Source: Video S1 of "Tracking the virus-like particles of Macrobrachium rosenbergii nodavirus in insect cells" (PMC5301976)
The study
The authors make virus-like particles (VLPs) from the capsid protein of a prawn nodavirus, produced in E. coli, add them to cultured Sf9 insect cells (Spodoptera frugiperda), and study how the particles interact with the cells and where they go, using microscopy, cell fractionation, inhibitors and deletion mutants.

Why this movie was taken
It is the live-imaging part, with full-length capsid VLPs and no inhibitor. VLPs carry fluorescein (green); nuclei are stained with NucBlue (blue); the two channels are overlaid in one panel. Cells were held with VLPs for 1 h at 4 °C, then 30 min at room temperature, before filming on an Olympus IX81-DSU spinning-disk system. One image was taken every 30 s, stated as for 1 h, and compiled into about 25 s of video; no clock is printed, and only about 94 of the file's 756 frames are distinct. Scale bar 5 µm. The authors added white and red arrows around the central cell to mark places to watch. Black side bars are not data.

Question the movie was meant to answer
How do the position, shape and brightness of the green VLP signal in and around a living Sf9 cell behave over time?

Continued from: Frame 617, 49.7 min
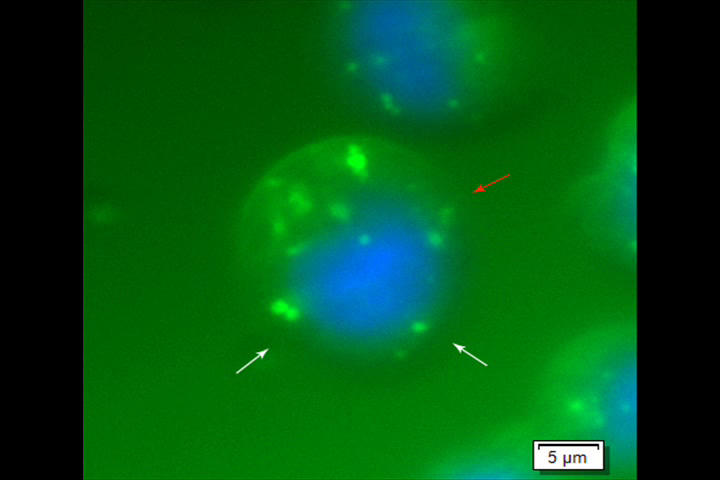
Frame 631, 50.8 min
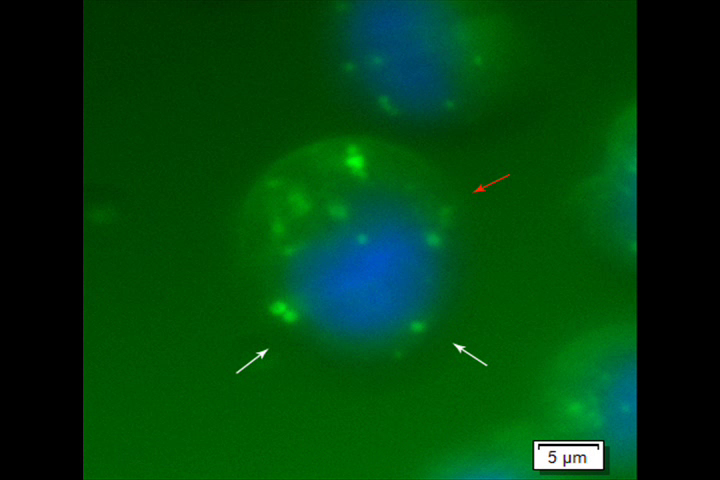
The Sf9 cell leaves its VLP compartments where they were, apart from a small shared shift in a single sampling step. The cluster above the nucleus, the two-lobed body, the spot over the nucleus and the lower spots all move about 0.2 µm toward the left flank. The spots in the neighbour above shift about 0.2 to 0.3 µm, mostly the same way, while the lower-right cell barely moves. Slight drift or rolling of loosely attached cells probably explains this better than motor transport or whole-stage drift.

The bodies under the upper-left flank stay almost fixed around their darker gaps. The streak at the nuclear edge below them shifts about 0.35 µm, so the cytoplasm may be deforming slightly.

With less glare, the two lobes at the left nuclear edge are distinct again, and the cluster above shows about three parts, supporting packed compartments without fusion. VLP signal, nuclear stain and background dim together, so neither acid quenching nor VLP loss is shown.

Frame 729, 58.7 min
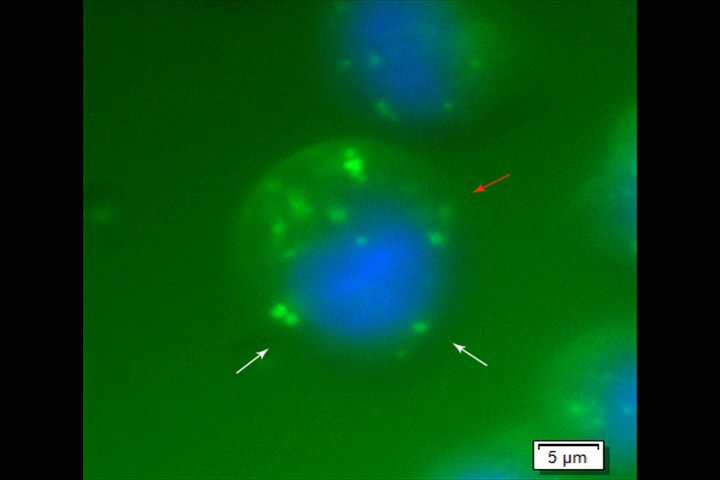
The Sf9 cell nears the end of the hour with its VLPs parked in the same grouped bodies around the nucleus. Over eight minutes the three-part cluster above the nucleus and the two-lobed body at its left edge move only about 0.2 to 0.35 µm, and neither group visibly merges or divides. The upper cell edge dips by a similar amount, while spots on the red-arrow side shift about 0.2 µm outward, so slight cortical deformation or rolling probably carries them without motor transport. This long stillness supports tethered or crowded endosomes, although surface-bound aggregates could also stay put.

Nuclear stain and background rise together by 57.4 min, giving no sign of fresh uptake. Allowing for such swings, some bodies have faded and others have not. Between similar unsaturated pictures at 32.7 and 55.3 min, the spot nearest the right white arrow loses about a third of its VLP signal and the two-lobed body about a fifth, while the spot over the nucleus and the cluster above it hold nearly steady. Uniform bleaching would not be so selective. Acid quenching or VLP loss could be, but so could a slight loss of focus, although the fading spot hardly broadens.

In the neighbour above, left-hand spots move slightly up and right-hand and lower ones down, consistent with small local rolling or deformation. The nucleus gains no VLP accumulation.

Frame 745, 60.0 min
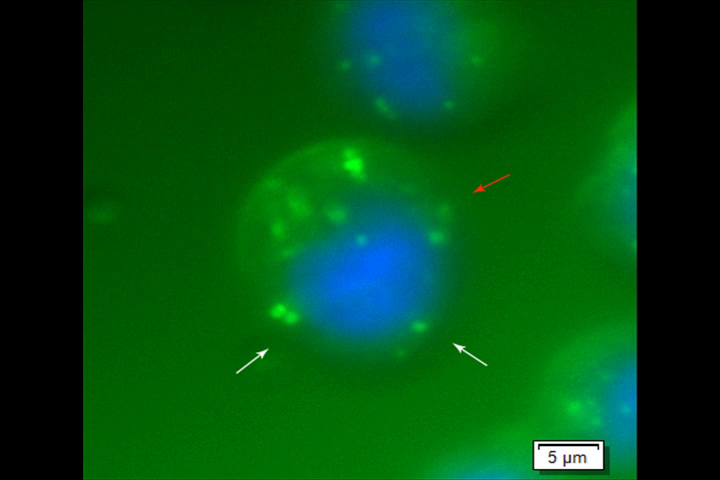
The Sf9 cell closes the hour with its VLP compartments still parked in the cytoplasm around the nucleus. The cluster above the nucleus stays fixed and the two-lobed body at its left edge moves about 0.1 µm, with no merging or division. The left-flank rim sharpens as the bodies beneath it soften, so slight rolling or refocusing is likelier than vesicles dispersing.

In the neighbour above, the right-flank spot rises about 0.3 µm while the left one dips slightly, reversing the tilt of the previous interval. This supports small back-and-forth rocking of loosely attached cells, not directed transport.

Across the hour, the movie shows long-lived VLP clusters that jostle, approach and part, with few movements that suggest motors and no nuclear accumulation. Slow rolling carries bodies into and out of focus and explains most apparent rings, discs and new spots. Retention in tethered endosomes is plausible, but without a membrane or endosome marker, surface aggregates remain possible. Some bodies also fade while others do not, for reasons the movie cannot settle. Whether any VLPs escape into the cytosol as dim single particles cannot be judged here.

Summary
Sf9 cells hold VLPs, shells without a viral genome that bind cells but cannot replicate, in discrete spots and clusters, the largest probably containing many particles. In fish cells, VLPs of another nodavirus enter by clathrin-mediated endocytosis, depend on the cytoskeleton and gather near the nucleus within 1.5 h (PMC5299686). That is a reasonable framework here, though this movie has no endosome marker.

At 0.0 min the central cell carries about ten scattered spots, mostly in the cytoplasm around the nucleus. Early on these are restless: one jumps about 1.5 µm and partly returns (5.6 to 6.8 min), two approach, touch and part (9.0 to 14.7 min), and one moves inward and back (19.2 to 20.3 min). The upper surface bulges, then smooths into one arc (about 28 min). By 32.7 min most of the bright signal sits in lobed bodies above and to the left of the nucleus, which then barely move to 60.0 min. Throughout, the cell slowly rolls. Rings near the left white arrow (7.9 min), near the red arrow (5.6 min) and over the nucleus (20.3 min) each become compact bodies later (11.3, 12.4 and 47.4 min), as defocused VLP bodies coming into focus would, so large vesicles are not established.

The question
The movie answers this partly. Position: VLP signal stays in discrete bodies around the nucleus, and the typical movement of spots relative to one another falls from about 0.3 µm per picture before 14 min to about 0.1 µm after 30 min. The small spot over the nucleus persists but could lie above or below it, so nuclear entry is not shown. Shape: scattered spots give way to lobed groups, and rings and hazes become compact, but rolling and focus explain much of this. Brightness: most swings are shared by nuclear stain and background. Allowing for them, between 32.7 and 55.3 min the spot nearest the right white arrow loses about a third of its signal and the two-lobed body about a fifth, while the cluster above the nucleus and the spot over it hold nearly steady. Acid quenching, particle loss and slight defocus cannot be separated, and surface clusters cannot be told from internal vesicles. Only 54 different pictures are present, about 1.1 min apart if they span an hour; at the stated 30 s they would span 27 min and speeds would double.

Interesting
1. VLP bodies become quieter, in the central cell and in the neighbour above. Endosomes may become tethered or crowded, but the cells may also settle, recover from chilling or suffer light damage. The slowing is fairly certain, its cause is not. Track VLPs with nocodazole, without prior chilling, and at lower light dose.

2. Lobed bodies stay together without visibly merging: the pair at the left nuclear edge and the cluster above the nucleus persist from 32.7 to 60.0 min. They could be docked endosomes whose fusion is stalled, or VLP aggregates. Confidence in persistence is high, in docking low to moderate. Rab5 and Rab7 markers with z-stacks or correlative electron microscopy would distinguish these.

3. Some VLP bodies fade while others in the same cell do not (32.7 to 55.3 min). Compartments may differ in acidity, or lose particles at different rates, or one part of the cell may be leaving focus. Confidence in the unequal fading is moderate, in its cause low. Compare with a pH-insensitive dye on the same VLPs, add bafilomycin, quench surface fluorescein with trypan blue, and record z-stacks.

